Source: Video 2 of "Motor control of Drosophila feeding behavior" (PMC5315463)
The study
The authors describe the muscles and motoneurons of the adult Drosophila proboscis (the feeding organ) and switch chosen neurons on or off in living flies to test what each contributes to proboscis movement.

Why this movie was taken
It is a reference experiment in which sensory neurons, rather than motoneurons, are activated artificially. The fly is Gr5a-Gal4>Chrimson: sweet-taste sensory neurons carry Chrimson, a red-light-activated channel. Flies were raised on food with all-trans retinal, mounted on a glass coverslip and filmed in a dark room. The colour is the illumination, not a fluorescent marker: blue (475 nm) is the control light and red (633 nm) the activating light. One continuous sequence runs control, activation, control, first in real time and then repeated in slow motion (0.4x speed). The caption mentions no sugar stimulus. Behaviour was generally recorded at 25 or 50 frames/s; the rate for this file is not stated. No clock or scale bar is visible in the frames supplied, and the caption does not state the viewing angle.

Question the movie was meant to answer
Does the fly's proboscis behave differently under activating and control light, and if so, how and when?

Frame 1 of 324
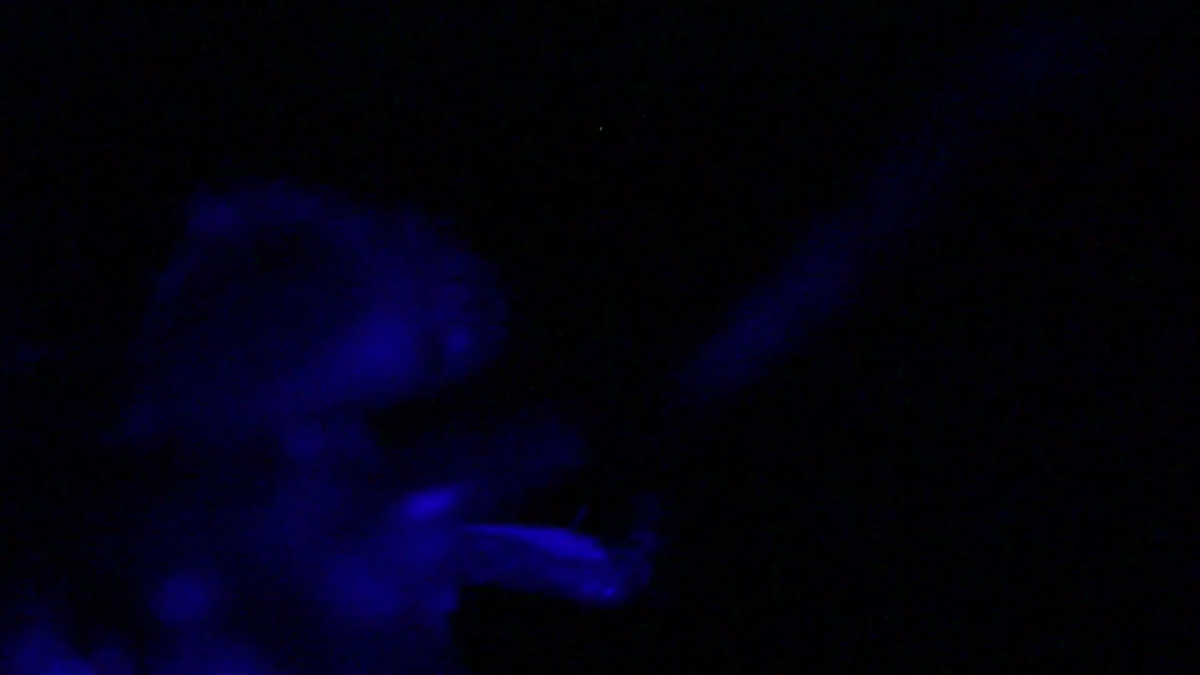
The system is the adult fly's feeding reflex, which runs from taste neuron to brain to muscle. The proboscis has three jointed parts, a rostrum at the base, a haustellum and the paired labella at the tip, and it normally rests folded against the underside of the head. In other work, Gr5a neurons in taste bristles of the labella and legs detect sugar and send axons mainly to the subesophageal zone. Circuits there recruit the motoneurons that swing the rostrum out, unfold the haustellum, and extend and spread the labella. Here Chrimson stands in for sugar: red light should depolarise these neurons, so any extension must be generated by the fly's own downstream circuit.

The fly is now under 475 nm control light, which should drive Chrimson only weakly, so the sweet pathway is probably near its baseline. The fly is in side view, held head-up with its ventral side toward the legs. The proboscis is most likely the compact, rounded bulge next to the darker eye, on the same side as the forelegs, and it appears folded. Below the head, the two slender segments are probably foreleg femora, and a faint, blurred limb is raised out in front of the face. One frame says nothing about movement, and the dim light could hide small labellar postures.

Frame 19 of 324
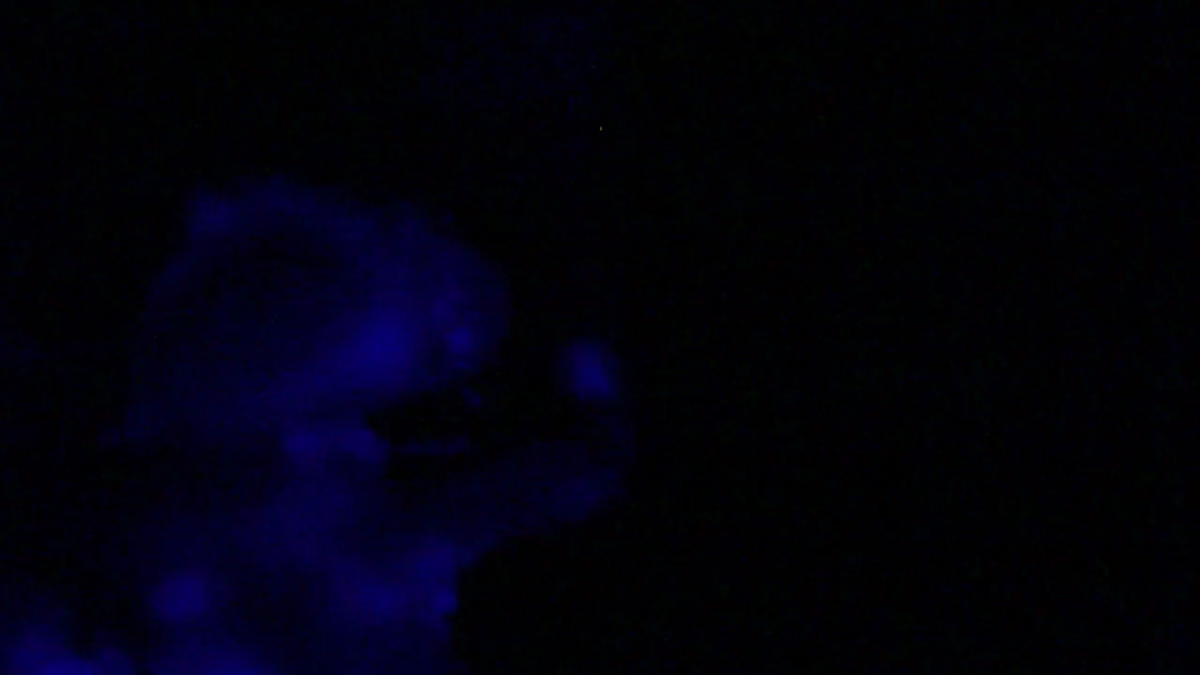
The fly is moving its legs under control light while its head stays still, and no proboscis extension is evident. The slender appendage below the head dips, lifts and changes apparent length from one sampled moment to the next. It now bends upward to a blurred end in front of the face, most likely the far part of a raised foreleg, though the dim light keeps that identification provisional.

Leg motoneurons in the ventral nerve cord drive such movements, so this is probably spontaneous struggling or searching by a restrained fly. Visual arousal by the blue light is possible too. The fly is therefore active, and a still proboscis would not simply reflect general inactivity. The folded bulge next to the eye keeps its outer edge throughout, and a thin projection at the junction of head and thorax stays in place. This fits a sweet pathway near baseline.

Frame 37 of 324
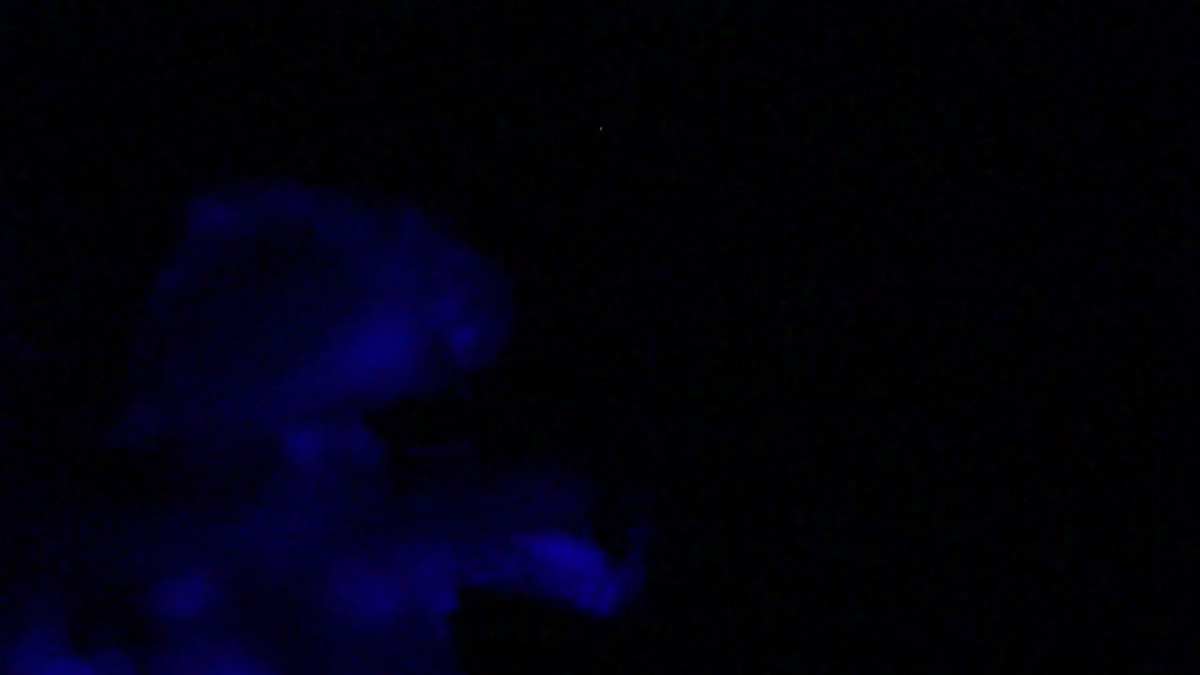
The fly keeps sweeping its forelegs under control light, while the feeding motor system stays quiet. Twice, a long, jointed limb rises well above the face from a bend in front of the thorax; soon after, it is folded down again. That length and jointing confirm the slender appendage as a foreleg, probably femur with tibia and tarsus beyond. A second, fainter limb is sometimes visible alongside, so both forelegs are probably in view.

The bend opens and closes within a few frames each time. Antagonist tibia muscles probably drive much of this, with more proximal joints swinging the limb. In other work, flies lacking tarsal support make similar searching movements, so restraint may be enough to explain it.

Meanwhile the head holds still, and the folded bulge next to the eye keeps its outline. Vigorous leg activity therefore occurs without visible proboscis extension.

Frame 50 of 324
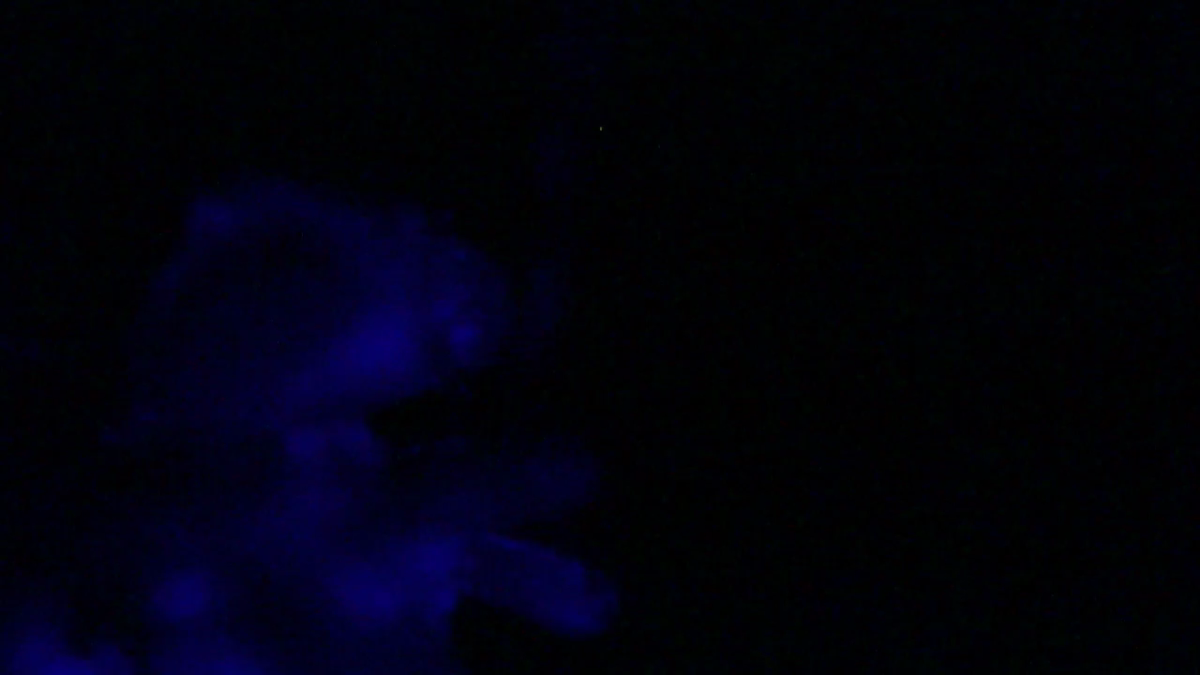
The fly still drives its forelegs without recruiting the proboscis, so the motor activity stays confined to the legs. The nearer foreleg begins folded, then opens at the joint in front of the thorax, so that its distal segments reach up and forward past the head. It folds again, with its proximal segment tilted lower, and then a limb rises almost vertically in front of the face. It is too blurred now to say which foreleg this is.

The nearer leg's proximal segment shifts much less than the parts beyond it, supporting the earlier idea that tibia muscles produce most of the sweep, with smaller contributions nearer the body. The other leg's proximal segment stays nearly still, so the two forelegs are probably not moving in step.

The head holds its position and no mouthpart swings out. Any Chrimson current evoked by control light therefore seems insufficient to trigger visible extension, although dimness could hide small labellar movements.

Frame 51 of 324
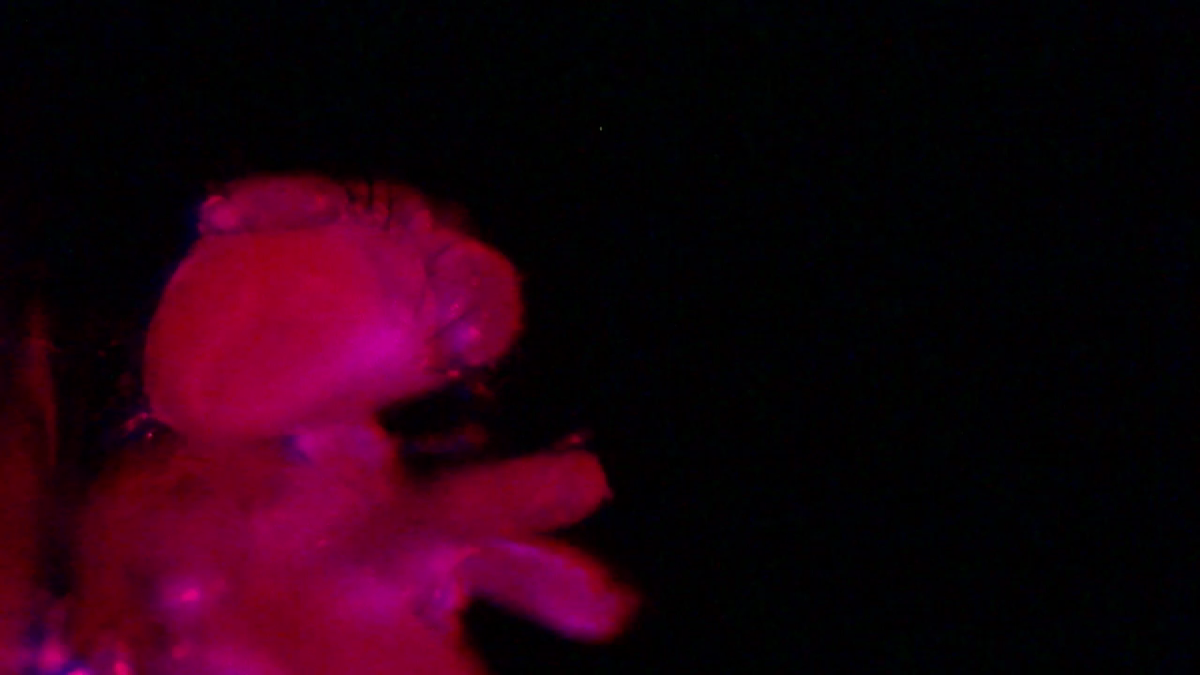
The activating light has just come on, so the Gr5a neurons should now be starting to depolarise through Chrimson, but the feeding muscles have not visibly responded. The underside of the head keeps the outline it had one frame earlier, no rostrum swings out, and both forelegs hold nearly the same proximal positions. That is expected: spikes must reach the subesophageal zone, cross central synapses and recruit motoneurons before muscle shortens, probably longer than one frame. The control light has not gone off; the head is still lit by it at about its earlier strength, so the fly experiences added red light rather than a swap of wavelengths. This frame serves as the starting posture.

The fly is clearly in side view, with a large compound eye and the folded proboscis as a rounded, wrinkled bulge beside it on the leg side. The eye looked dark before because its screening pigments probably absorb blue and return red. The two thick forward segments are probably both forelegs' femora, supporting the earlier reading. The small mass at the junction of head and thorax, with its thin projection, lies away from the proboscis.

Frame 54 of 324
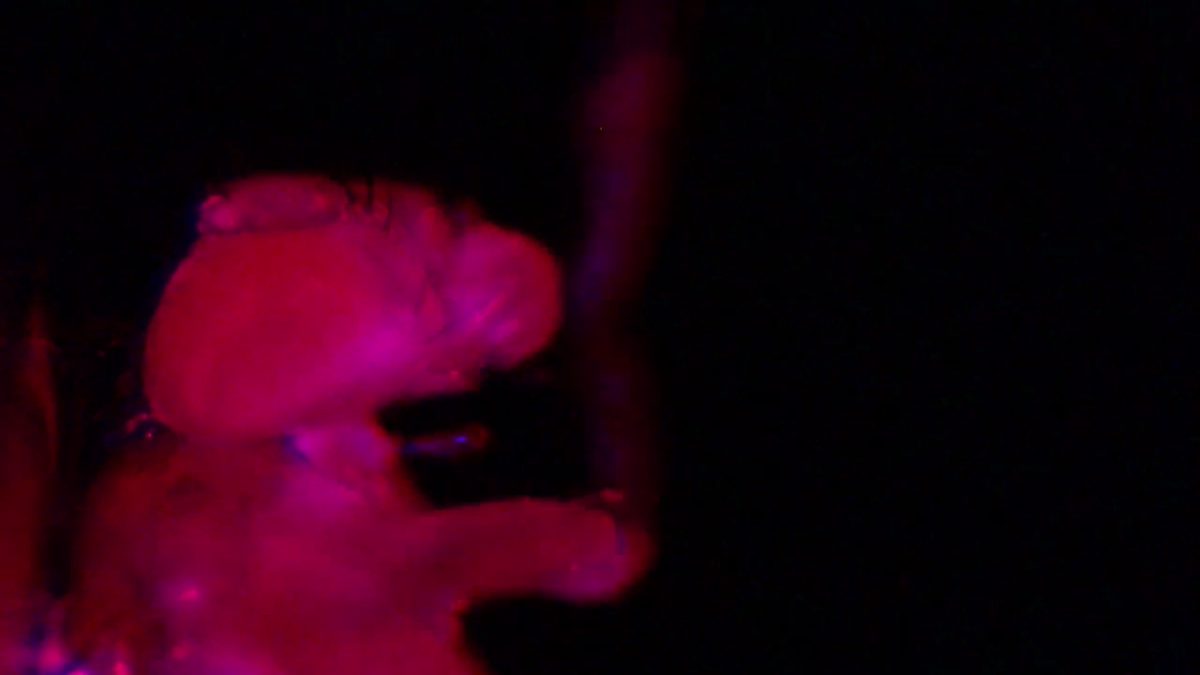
The sweet-taste pathway now seems to have reached the feeding muscles: the proboscis is beginning to protract shortly after the activating light came on. The rounded structure next to the eye barely shifts at first, then pushes outward faster over the last two frames, its wrinkled surface unfolding and its lower junction with the head filling in, while the eye and back of the head stay still. This movement confirms that the bulge on the same side as the forelegs is the proboscis.

Rostrum protractor muscles (muscle 9 in other work, PMC7316511) are probably starting this swing, but I cannot yet separate the joints. The mass at the head–thorax junction and the thin projection beside it stay put, so neither looks like proboscis.

The forelegs keep moving, and a blurred distal segment rises in front of the face, but proboscis movement begins before it arrives, so a push from the leg is unlikely.

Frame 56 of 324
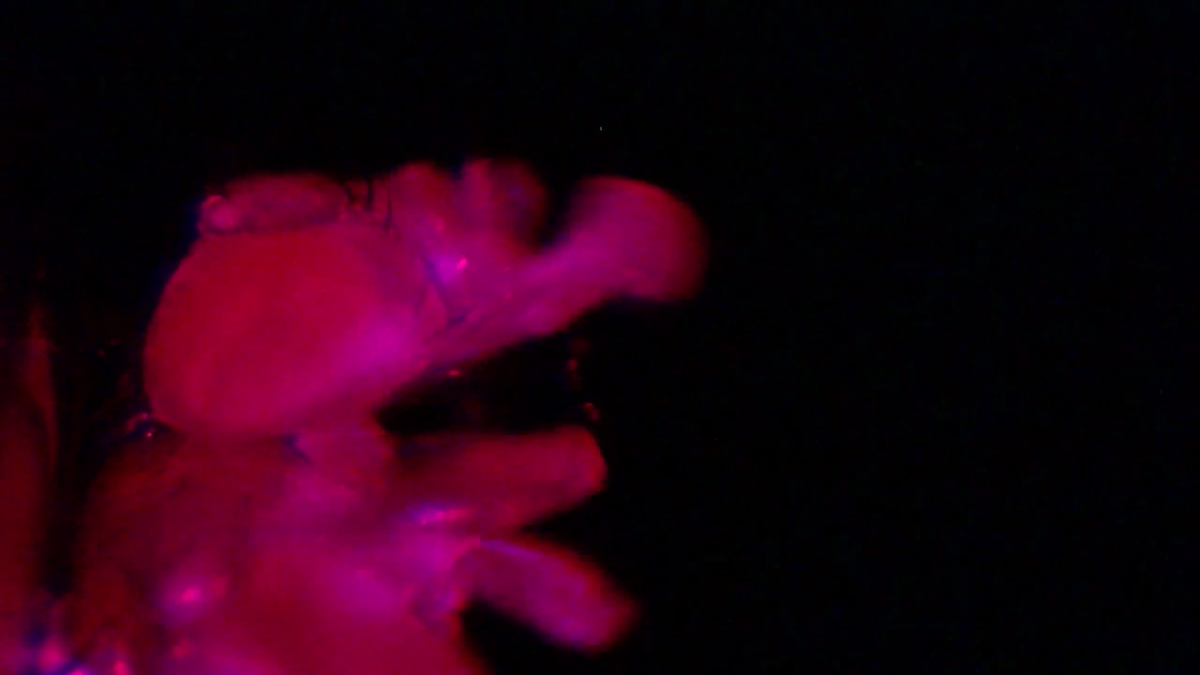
The fly is now in the fast phase of proboscis extension, with the sweet-driven motor command turning a compact bulge into a long, protruding organ. The proboscis tip advances further in the second frame step than in the first, so the movement is still accelerating. The rostrum has probably swung most of the way out, because its lower edge now runs straight from the head and a deep notch has opened between it and the face. Short lobes behind that notch, probably an antenna or maxillary palp, have become distinct.

The stalk ends in a blurred, rounded mass, either labella or a partly unfolded haustellum. Haustellum unfolding, attributed to muscle 4 in single-motoneuron tests (PMC7316511), has probably begun as well, overlapping with the rostrum swing rather than waiting for it. I see no clear labellar spreading.

The eye stays fixed, so the head is not lunging. The forelegs' proximal segments separate, one rising and the other lowering, showing that leg movement continues alongside feeding output.

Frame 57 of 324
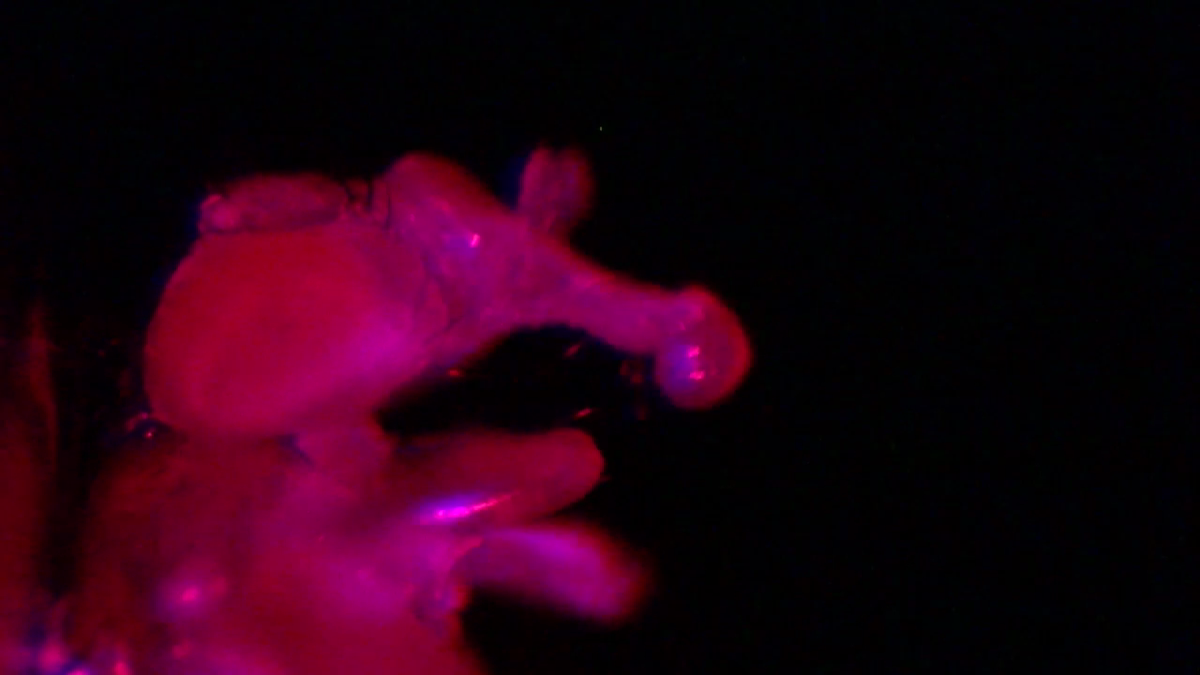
The feeding muscles have now unfolded the haustellum, so the proboscis is almost straight. One frame earlier the distal part was still bent toward the face. It has now swung through an arc toward the foreleg side, the notch has opened out, and a slender stalk ends in a distinct labellar knob. The blurred mass was therefore probably haustellum and labella together, with muscle 4 the likely driver of the unfolding.

The rostrum was still protracting too: the short lobe on its face-side surface was carried outward with it, which favours a maxillary palp over an antenna. Rostrum and haustellum movements thus overlap, as expected if the brain circuit recruits their motoneurons in close succession.

The tip is sharper than before, so it is probably slowing near the end of its stroke. The labella stay a compact knob tilted toward the legs, with no clear spreading. One foreleg swings upward while the eye stays fixed.

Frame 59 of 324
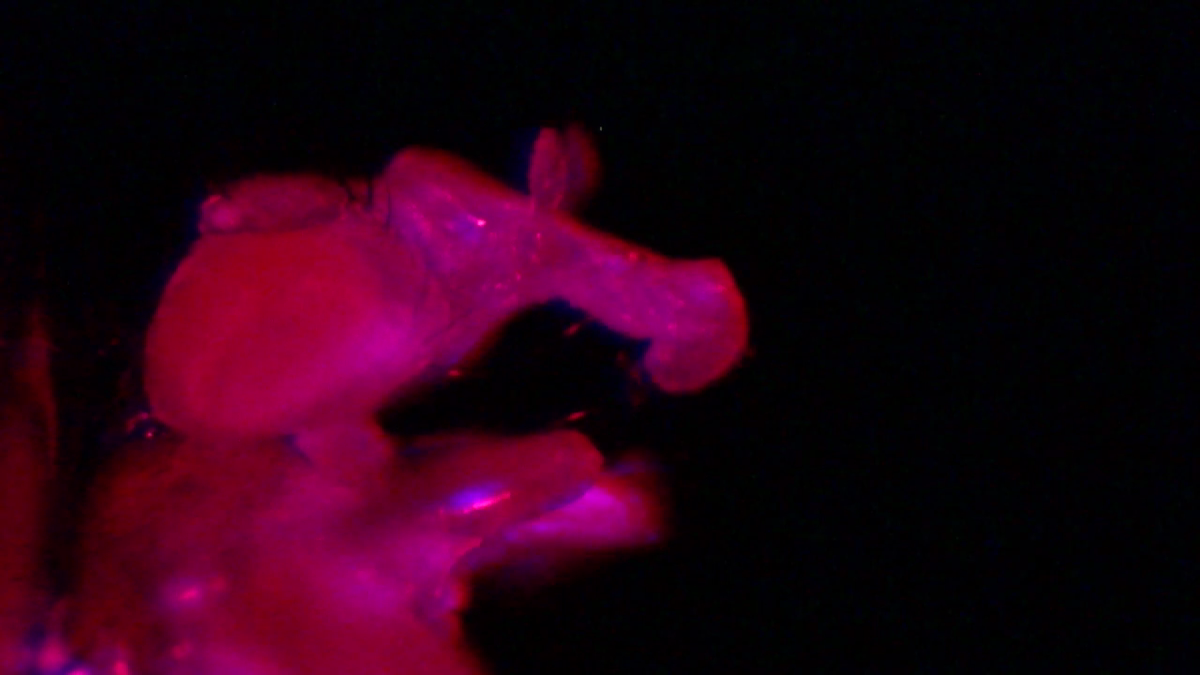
The sweet-driven motor program has now reached the most distal joint: the labella are extending and probably starting to open, while the rostrum and haustellum have almost finished their stroke. The proboscis tip advances little further, supporting the earlier sign of slowing. At first the labella keep their rounded, leg-tilted shape. Over the last frame step they lift on the face side and become a broad, blunt end facing outward, and the distal haustellum looks thicker.

Labellar extensor and abductor muscles probably drive this, perhaps helped by hemolymph pressure. A side view cannot separate true spreading from tilting or a slight twist. In feeding, this step would press the oral surface onto food. Here the frames show no food, so the sensory command alone seems sufficient, with labellar movement becoming obvious after the larger joints have swung out.

The palps tilt slightly more upright as the rostrum settles. One foreleg's proximal segment rises behind the other, so leg movement continues.

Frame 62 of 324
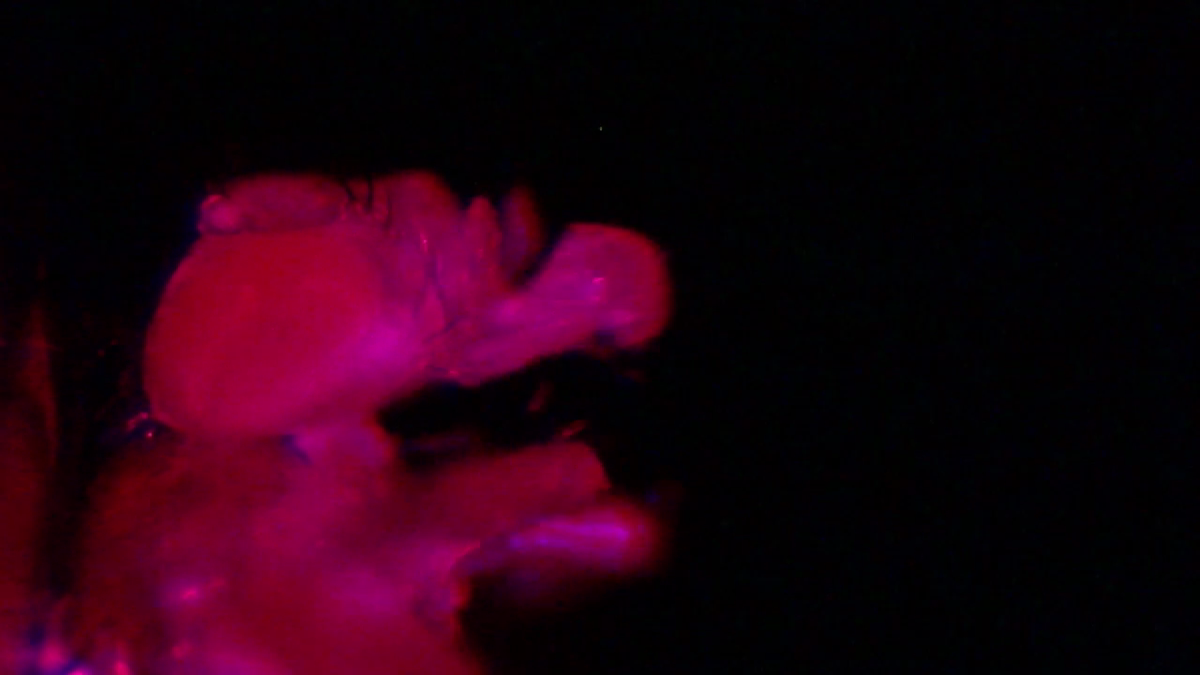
The proboscis is already being withdrawn while the activating light stays on, so the Gr5a neurons' drive is not simply holding it out. The tip barely moves at first, but the palps are already shifting back, so the rostrum starts to reverse almost as soon as the stroke ends. It then retracts quickly, carrying the palps toward the face and wrinkling its surface, while the haustellum swings faceward and reopens the notch behind it. The steady eye rules out a head movement.

The labella's faceward lift was brief: over the same first step they already start to round back into a knob tilted toward the legs, while remaining nearly as broad. They look blunt again once the haustellum has folded. The rostrum therefore reverses before the tip draws in, but labellar posture changes with it rather than clearly later. Rostrum retractors and haustellum flexors probably pull actively, perhaps helped by recoil as the protractors relax; in other work muscles 1 and 3 have these actions (PMC7316511). The cause could be an intrinsic feeding rhythm, proprioceptive feedback from full extension, or fading sensory drive; whether extension repeats under this light will help separate these.

